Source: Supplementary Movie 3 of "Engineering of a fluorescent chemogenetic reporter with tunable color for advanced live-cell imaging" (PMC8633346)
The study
The authors engineer pFAST, a small protein tag that fluoresces when it binds an added small-molecule dye (the dye chosen sets the colour), and test it as a label for proteins in cultured cells and chicken embryos.

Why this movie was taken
It is one of the multicolour tests of pFAST in living, proliferating tissue. Chick neural tubes were electroporated in ovo at embryonic day 2 with H2B-pFAST (histone H2B, marks chromatin) and pact-mKO (PACT domain of pericentrin fused to an orange fluorescent protein, marks centrosomes). About 24 h later the neural tube was dissected, mounted for en-face viewing of the neuroepithelium and filmed on a spinning-disk confocal with 5 µM of the dye HBP-3,5DOM. Colours are not stated for the movie; from the patterns, green is probably H2B-pFAST and red pact-mKO. Single panel; 20 frames, printed clock 0 to 38 min, so about 2 min apart. Scale bar 10 µm.

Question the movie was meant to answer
Where are the chromatin and centrosome labels in these cells, and how, if at all, do they change over time?

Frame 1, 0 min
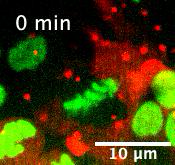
The chick neural tube is a pseudostratified epithelium whose progenitors span its full thickness. Their nuclei travel up and down with the cell cycle and normally divide at the apical, lumen-facing surface, where interphase centrosomes also sit at the base of the primary cilium. Electroporation labels cells mosaically: H2B-pFAST reports chromatin, and pact-mKO reports centrosomes, with surplus protein probably causing the cytoplasmic haze in strong expressers. The film tests whether both can be followed in living cells, including through division.

The central cell is in mitosis, at or near metaphase. Its chromatin is compacted into a ragged bar about 7 µm long, unlike the smooth oval interphase nuclei nearby. Two small pact-mKO spots lie on opposite sides of the bar, roughly 7 µm apart, and are probably its spindle poles; larger spots close to each make the assignment provisional. Because the plate is seen nearly edge-on, the spindle lies roughly in the epithelial plane, the orientation that in other work typically leaves both daughters with apical contact. The faint H2B signal around the plate is probably unincorporated histone spread through the cell after nuclear envelope breakdown. Many other spots have no nucleus beside them, as expected if they are apical centrosomes of cells with deeper nuclei or little H2B-pFAST. One frame cannot show whether the chromosomes are fully aligned or ready to separate.

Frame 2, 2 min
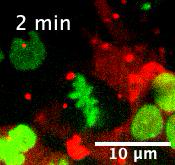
The mitotic cell has swung its whole spindle around within the epithelial plane without separating its chromatids. The chromatin bar has turned roughly 80° but remains a single plate about 7 µm long, while the line between its presumed poles has turned less, roughly 60°, so plate and spindle are not yet held exactly at right angles. Neighbouring nuclei and most nearby pact-mKO spots barely shift, so this is rotation inside one cell rather than movement of the tissue. A small centrosome spot lies on each side of the plate's new position, still about 7 µm apart. The larger spot that stayed put while the plate turned probably belongs to a neighbour. The pole farther from it is less certain, because a faint spot was already near that position at 0 min.

In other work on chick neuroepithelium, LGN and NuMA at the lateral cortex recruit dynein, which pulls astral microtubules and keeps spindles planar while allowing them to turn; that probably drives this swing. A chromatin projection toward one pole could be a chromosome arm or incomplete alignment.

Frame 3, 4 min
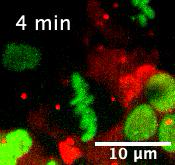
The spindle has stopped turning and is holding a metaphase-like plate between its poles, with no chromatid separation. Neighbouring nuclei and both pole spots have shifted about 1 µm together, so most of this motion is tissue or stage drift. Allowing for it, the spindle axis has barely changed, and the poles remain about 7 µm apart. The strong spot beside the plate's tip has faded while the two small spots persist, which supports these as the poles.

The plate now lies more nearly midway between them, having been closer to one. Kinetochore fibres and polar ejection forces probably drive this centring. A chromatin projection still points toward one pole, so full alignment remains unproven. The plate now looks curved and about 9 µm long, but a focal shift may contribute, because other nuclei and centrosomes changed outline or visibility too.

A lobed, compact chromatin mass is coming into view near the field's edge, possibly a second mitotic cell.

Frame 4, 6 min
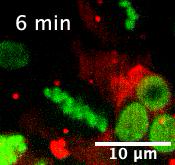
The spindle is turning again, so the stillness at 4 min was a pause, not the end of rotation. The chromatin plate and the line between its two pact-mKO poles have swung together by roughly 50° within the epithelial plane, while neighbouring nuclei and centrosomes only drifted about 1 µm. Plate and poles moving as a unit greatly strengthens the pole assignment. The spot near the plate's tip moved only with the tissue, so it probably belongs to another cell.

The poles remain about 7 µm apart and the plate is still single, so neither spindle elongation nor chromatid separation has begun. The plate is straighter and the projection toward one pole is no longer visible, consistent with better chromosome alignment, though a focus change could hide a stray arm. Uneven cortical dynein pulling on astral microtubules probably produces this stop-and-go turning.

The possible second mitotic cell's chromatin now forms a narrow bar, as expected for a plate viewed edge-on.

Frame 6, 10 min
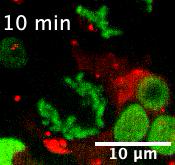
The central cell has entered anaphase. At 8 min it still held one plate with poles nearly 8 µm apart, but the spindle had swung partly back: plate by roughly 20° and pole line by roughly 40°, opposite to the turn at 6 min. Rotation was therefore a back-and-forth rocking, as expected if cortical pulling alternates between sites. By 10 min its chromatids form two opposed arcs roughly 5 µm apart, so cohesin cleavage by separase, normally triggered by APC/C, probably occurred within these two minutes. The pole axis has meanwhile turned forward again by nearly 30°. Each arc bulges toward its pact-mKO pole with arms trailing toward the midzone, as expected when kinetochores lead.

The sets are nearing their poles while pole separation has grown to about 10 µm, so chromosome-to-pole movement (anaphase A) and spindle elongation (anaphase B) overlap. Trailing arms nearly meet at one side, so separation is incomplete there; no furrow can be judged.

The second mitotic cell probably separated first: at 8 min its bar had opened into clumps around a clear centre, though a tilted plate could look similar. By 10 min a branched chromatin set has a centrosome on its outer side and a likely sister at the field's edge.

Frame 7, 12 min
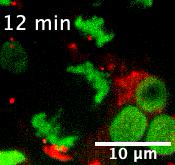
The central cell has moved into late anaphase, with both its chromatid sets and its spindle poles drawing apart. The sets' centres are now about 9 µm apart, up from roughly 5 µm, while the pact-mKO poles have gone from about 10 to 12 µm. Spindle elongation therefore accounts for about half of the added separation; further movement toward the poles and inward gathering of chromosome arms likely supply the rest. The arms that nearly met at 10 min have cleared, leaving a wide gap with no continuous chromatin bridge in this plane. A faint H2B wisp from one set could be a lagging arm or out-of-focus chromatin.

The spindle axis has barely turned, so the earlier rotation has stopped and separation remains in the epithelial plane. Each arc is shorter and smoother, consistent with chromosome clustering. Without a membrane label, furrowing cannot be judged. The pact-mKO haze has been falling steadily since the start, in step across cells, so bleaching is likely and fading alone should not be read as loss of a centrosome.

In the second cell, the chromatin set has compacted and moved about 1.5 µm with its centrosome, away from the presumed sister and more than neighbouring nuclei drifted, supporting anaphase there.

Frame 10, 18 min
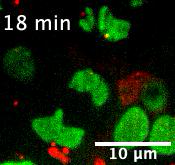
The central cell has passed from anaphase into telophase, so its two chromatid sets are becoming daughter nuclei. They stop moving apart: their centres stay roughly 8 to 9 µm apart until 16 min and are about 7.5 µm apart by 18 min, and the pact-mKO poles hold at about 11 to 12 µm after the fast elongation of anaphase. Meanwhile each thin H2B arc fills out into a plump, lobed mass with smoother edges. In other cells this accompanies falling Cdk1 activity, chromatin decondensation and nuclear envelope rebuilding, probably under way here, though no envelope marker confirms it.

The 12 min wisp is now a solid lobe of its set pointing toward the sister, without a visible bridge, so it was probably an out-of-focus arm rather than a lost chromosome. One centrosome now sits against its daughter's chromatin; the other lies between its chromatin and a large neighbouring pact-mKO cluster and is hard to separate from the cluster.

The second cell's chromatin similarly broadens into finger-like lobes, and by 18 min one piece looks detached. These lobes may join outside this optical plane, so missegregation cannot be concluded. Cytokinesis remains unmarked.

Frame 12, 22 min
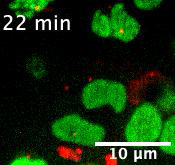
Both central daughters are rebuilding interphase-like nuclei. Their H2B-pFAST masses lose their finger-like lobes: one becomes a smooth oval and the other a plump kidney shape, with a shallowing cleft facing its sister. The kidney-shaped nucleus gains nearly a third in area while its H2B signal dims only slightly, consistent with nuclei swelling and chromatin decondensing behind new envelopes, though a small focal shift is possible.

The nuclei also approach each other, their centres going from about 7.5 to 6 µm apart, and the candidate inherited centrosomes close from about 11 to 8 µm. Spindle forces are therefore no longer holding the sets apart; spindle disassembly and daughter-cell reshaping probably allow this.

In the oval daughter, a small pact-mKO spot shifts about 1 µm relative to the nucleus, from its outer edge to lie over it. Its path leads back to the former spindle pole, so it is probably the inherited centrosome and may be returning toward the apical surface, but depth is unresolved. The sister has two spots nearby; the one closer to its chromatin continues from the other pole and is the likelier centrosome.

In the second cell, the apparently detached chromatin now abuts the main mass, favouring a lobe of one nucleus over missegregation.

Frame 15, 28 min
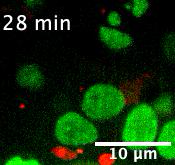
The two central daughters have completed the shape change to rounded, early-G1-like nuclei. The oval one rounds up first, its long axis dropping from about 7 to 5.5 µm by 24 min; its sister fills its cleft gradually and has lost it by 28 min. Both now show darker, H2B-poor patches, probably reforming nucleoli. Chromatin expansion and nuclear import behind new envelopes probably smooth these outlines. Their centres close only slightly, from 6 to a little over 5 µm, leaving the nuclei nearly touching.

The pact-mKO spot over the oval daughter vanishes by 24 min, through depth or bleaching, so its apical return is unproven. A faint spot beside the sister almost disappears at 26 min but is back at 28 min, holding about 3 to 3.5 µm from the nuclear centre as the nucleus drifts, so it is probably that daughter's centrosome, now beside the nucleus rather than against it.

In the second cell, the lobes join at 24 min, but by 28 min a round chromatin body about 2 µm across lies apart from a shrinking main mass. This reopens the micronucleus possibility, although a lobed nucleus leaving the focal plane seems likelier. Meanwhile a faint nucleus nearby grows brighter and wider, from nuclear migration or focal drift.

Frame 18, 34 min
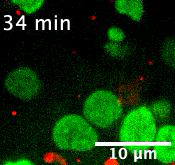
The two daughters stay in an early-G1-like state: their nuclei remain smooth and about 5 µm apart, nearly touching, with no further migration or separation in this plane. The one farther from the large pact-mKO cluster becomes almost circular (about 5 µm). Its sister broadens slightly and keeps an H2B-poor centre, consistent with a nucleolus; the first nucleus's patch has largely evened out, so that call is weaker.

The faint pact-mKO spot stays beside the rounder daughter throughout, moving with it at a steady distance, which supports it as that cell's centrosome. Near the sister, a small spot separates from the cluster (about 2.4 to 3.7 µm) and heads away from the nucleus. It already sat by the cluster while this daughter's presumed pole was separately visible, so it more likely belongs to another cell.

In the second cell, the main chromatin mass fades while the round body comes to abut it, and a third tiny fragment shows briefly. Different depths of one lobed nucleus probably explain this, but a micronucleus remains possible. The faint nucleus nearby keeps widening, to about 4.5 µm, as migration or focal drift would produce.

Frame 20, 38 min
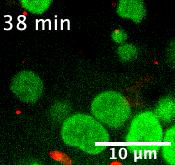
The central daughters remain in interphase and show no sign of re-entering mitosis. Their nuclei still nearly touch, centres about 5 µm apart, a spacing unchanged since 30 min, and the rounder one stays close to 5 µm across. Its sister lengthens from about 6 to 7 µm and gains a notch and a bulging lobe on its outer side, while its H2B-poor centre evens out. Crowding by neighbours may be deforming it, but a different optical section could also do this, so its nucleolus is less secure. The rounder daughter's candidate centrosome is still faintly present at 36 min and gone at 38 min; the spot near the sister was heading for the field's edge and may simply have left view.

Two neighbouring nuclei come into view and others brighten while small pact-mKO spots are lost. Because interphase centrosomes sit apically, focal drift basally probably contributes; bleaching probably adds to it, since diffuse pact-mKO is now about a tenth of its starting level while H2B-pFAST in the same neighbours is undiminished. The faint nucleus nearby has stopped widening but still brightens.

In the second cell, the chromatin now forms two smooth, round bodies, about 2 and 2.6 µm across, with centres slightly farther apart. A pact-mKO spot overlies the smaller one. A lobed nucleus linked outside this plane or a micronucleus both remain possible.

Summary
In this pseudostratified epithelium, progenitors divide at the apical surface, and the orientation of the spindle sets where the daughters lie. H2B-pFAST reports chromatin and pact-mKO reports centrosomes. One central progenitor went from metaphase to early G1 in 38 min. From 0 to 8 min its single chromatin plate rocked within the epithelial plane: it turned, paused at 4 min, turned again by 6 min and swung partly back by 8 min, with the poles 7 to 8 µm apart. Chromatids had separated by 10 min. By 12 min the sets were about 9 µm apart and the poles about 12 µm, so spindle elongation contributed about half of the separation. Rotation had largely stopped. By 18 min the sets had become plump, lobed telophase masses, and from 22 to 28 min they rounded into smooth nuclei, probably by decondensing within re-formed envelopes. The sister nuclei drew together to about 5 µm by 30 min and then held there. A second cell, probably in anaphase from about 8 min, ended with two separate-looking chromatin bodies. Cytokinesis was never marked.

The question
The movie answers the question clearly for chromatin and partly for centrosomes. H2B-pFAST stays on chromatin through division: a plate at 0 to 8 min, two separating sets at 10 to 12 min, and smooth daughter nuclei at 28 to 38 min. Neighbouring interphase nuclei keep the label with little fading. Small pact-mKO spots flank the plate, turn with it and lead the sets apart, clearest at 6 to 12 min. Later, one pole can be followed, with gaps, to a faint spot beside its daughter nucleus until 36 min; the other passes over its nucleus at 22 min and is then lost. Some pact-mKO also fills the cytoplasm or forms large clusters in certain cells, probably surplus protein. The diffuse pact-mKO signal falls about tenfold over the movie, probably mostly by bleaching. Bleaching and focal drift together mean that a vanished spot does not show a centrosome was lost.

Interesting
First, the spindle rocked before anaphase: the plate turned about 80° by 2 min (the pole line about 60°), both turned about 50° from 4 to 6 min, and both swung back 20 to 40° by 8 min. Pulling by cortical dynein that alternates between sites could produce this. I am confident of the turn and its reversal, but not of continuity at 2 min sampling. Fast volumetric imaging with LGN or NuMA knockdown would test it.

Second, the daughter nuclei approached from about 9 to 5 µm, mostly between 16 and 30 min. Cell reshaping after cytokinesis could push them together, or they could be moving basally side by side. I am confident of the approach in projection, not in depth. A membrane marker, z-stacks and myosin or microtubule inhibition would separate these causes.

Third, the second cell's chromatin became two rounded bodies (28 to 38 min). This could be a micronucleus from missegregation or one lobed nucleus cut by the optical plane. My confidence in a micronucleus is low. Z-stacks with lamin and kinetochore markers, compared with cells lacking the pact-mKO construct, would show whether it is real and whether the construct contributes.

